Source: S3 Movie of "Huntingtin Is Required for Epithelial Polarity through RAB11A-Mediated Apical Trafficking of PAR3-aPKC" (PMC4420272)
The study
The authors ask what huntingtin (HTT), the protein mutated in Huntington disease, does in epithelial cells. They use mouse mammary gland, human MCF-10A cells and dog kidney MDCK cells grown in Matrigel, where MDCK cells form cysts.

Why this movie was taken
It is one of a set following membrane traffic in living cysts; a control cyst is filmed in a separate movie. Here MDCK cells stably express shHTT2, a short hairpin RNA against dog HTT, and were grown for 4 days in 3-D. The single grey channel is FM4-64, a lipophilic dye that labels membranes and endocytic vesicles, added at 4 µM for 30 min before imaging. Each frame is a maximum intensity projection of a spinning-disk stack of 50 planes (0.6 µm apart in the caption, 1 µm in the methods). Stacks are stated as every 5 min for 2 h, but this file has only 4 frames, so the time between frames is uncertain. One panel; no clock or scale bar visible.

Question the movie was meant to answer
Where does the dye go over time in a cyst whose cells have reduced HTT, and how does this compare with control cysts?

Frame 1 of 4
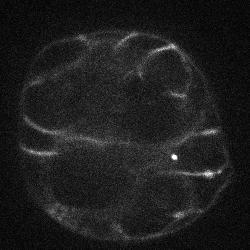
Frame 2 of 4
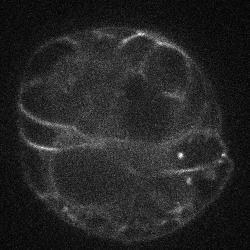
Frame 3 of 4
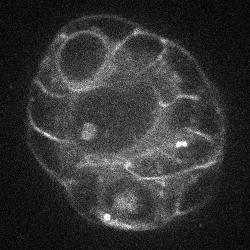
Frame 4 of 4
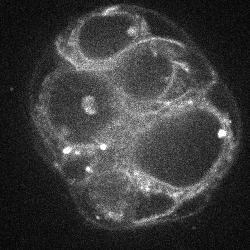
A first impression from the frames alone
The multi-compartment architecture may exist from the start and only be revealed as the cytoplasm fills with dye. Seen: in frames 1-2 a curved labelled border already partly encloses a rounded dark region in the upper-right flank. The faint haze of frame 2 outlines further broad dark ovals. In frames 3-4 several dark compartments stand out against brighter cytoplasm. Inference: the cyst may have had several lumens, vacuoles or large nuclei throughout, with dye acting as a negative stain. If so, the movie records an older architectural defect as well as a traffic defect, and poor apical labelling could follow from having many small, sealed or intracellular apical compartments. This contrasts with reading frame 4 as new compartment formation.

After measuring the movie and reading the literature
Several dark compartments already present when filming starts
In one kidney-cell cyst with reduced huntingtin, at least two large dark compartments, probably cavities, are already visible in the first frame and become more obvious as the cytoplasm around them takes up dye, which fits the paper's own finding that most such cysts have several cavities at day 4.

MDCK cells normally build a cyst around one central cavity. Did the many dark compartments at the end of this huntingtin-knockdown movie form during filming, or were they there from the start?

The decisive tests, an apical or nuclear marker at dye addition and the full z-stack, cannot be run: each frame is one grey image. What follows concerns dark compartments in one cyst; calling them lumens is inference.

The observation holds. In frame 1 two large areas, and a weaker third, are darker than cytoplasm: 17 to 21 grey levels against 28 to 43, about 0.6 of their ring. By frames 3 and 4 ratios are 0.44 to 0.61, while cytoplasm has brightened to 81 and 116. Shuffled pixels do not produce such areas, and frame 4 degraded to frame 1's quality still shows its compartments. A closed-edge test finds 7, 8, 6 and 4 dark areas over the four frames; only two in frame 1 are large, and both recur in frame 2. The test also accepts nuclei or cells. The upper-right area named by the reader is irregular and may be a cell.

The same test finds one compartment in frame 1 of the control and the rescued cyst, and never more later. The control lumen, too, is dark first and outlined afterwards. Two of three other depleted movies have several in frame 1 (shHTT1 6, kinesin-depleted 4). The third, shHTT2 with PAR3, goes from 0 to 3, which speaks against the claim, though the file is noisy.

The best explanation is that at least two lumens preceded the film, about 80% likely. Individual compartments cannot be followed, because frames 2 and 3 do not register. The frames look like optical sections, and the published 40-minute panel is not the movie's frame 2. Rotation or plane change therefore probably contributes to apparent new compartments.

The source paper already reports the main point: at day 4 only 28% of shHTT2 cysts have a normal lumen and most contain several, with matching images. Other MDCK knockdowns show multi-lumen defects from the first divisions, and lumen number changes over days.

That architecture causes poor apical labelling is untested. Ninety minutes of nocodazole disturbs dye traffic without changing lumen number, so multiple lumens are not required for a traffic defect; a contribution remains possible. The finding helps in reading the movie correctly but is ordinary.

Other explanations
1) New compartments form during filming: about 10%. For: S6 goes 0, 1, 2, 3; rounder outlines in S3 frames 3-4. Against: S3 counts do not rise (7, 8, 6, 4); control and rescue stay at 1; degraded frame 4 shows that frame 1 could reveal them; only 90 min elapse by the Fig 5A labels.
2) Rotation or change of optical plane alters which compartments are seen: about 80% likely as a contributor, compatible with the main reading. For: frames look like sections, since full-depth maxima should cover lumens (inference); no registration from frame 2 to 3; the Fig 5A 40-min panel is visibly not movie frame 2.
3) Dark areas are nuclei or unlabelled cells: likely for many peripheral ones and possible for the upper-right one; about 15% for the two large ones. Against for those: roughly 16-18 µm equivalent diameter (area 3866-5001 px; scale transferred from Fig 5A), larger than the nuclei in Fig 4G, and a hazy band at the edge rather than only a thin membrane.
4) Intracellular vacuoles: about 10% for some, for example the fully rimmed upper-left body in frame 3; untested.
5) Noise or display scaling: under 3%.

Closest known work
PMC4420272 (opened): nearest. Same cells and day, multi-lumen phenotype counted in fixed cysts; left over is only reading it in the early frames of a live dye series.
PMC4303893 (opened, passages): knockdown MDCK cysts with multiple lumens arising from the first divisions and persisting for days; different genes, no FM4-64.
PMC12238380 (opened, passages): live MDCK cysts nucleate several lumens in the first 24 h, then fuse over days; no HTT.
PMC4822036, PMC5128791 (abstract openings only, not opened): Rab35 and Rab14 in MDCK apical positioning or specification.

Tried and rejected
Watershed count: includes nuclei and background flaps (6-7 areas in the single-lumen control). Phase-scrambled null: not exceeded even by visible compartments in frame 4. Rotation registration between frames 2 and 3: failed. Random-point comparison in the closed-edge test: uninformative, points fall inside dark areas. Rim profiles: qualitative only; control 7-8 times lumen in frame 4 against about 2-2.7 in shHTT2, but backgrounds were processed differently. My first statement that all three other depleted movies repeat the finding was too strong: S6 fails.

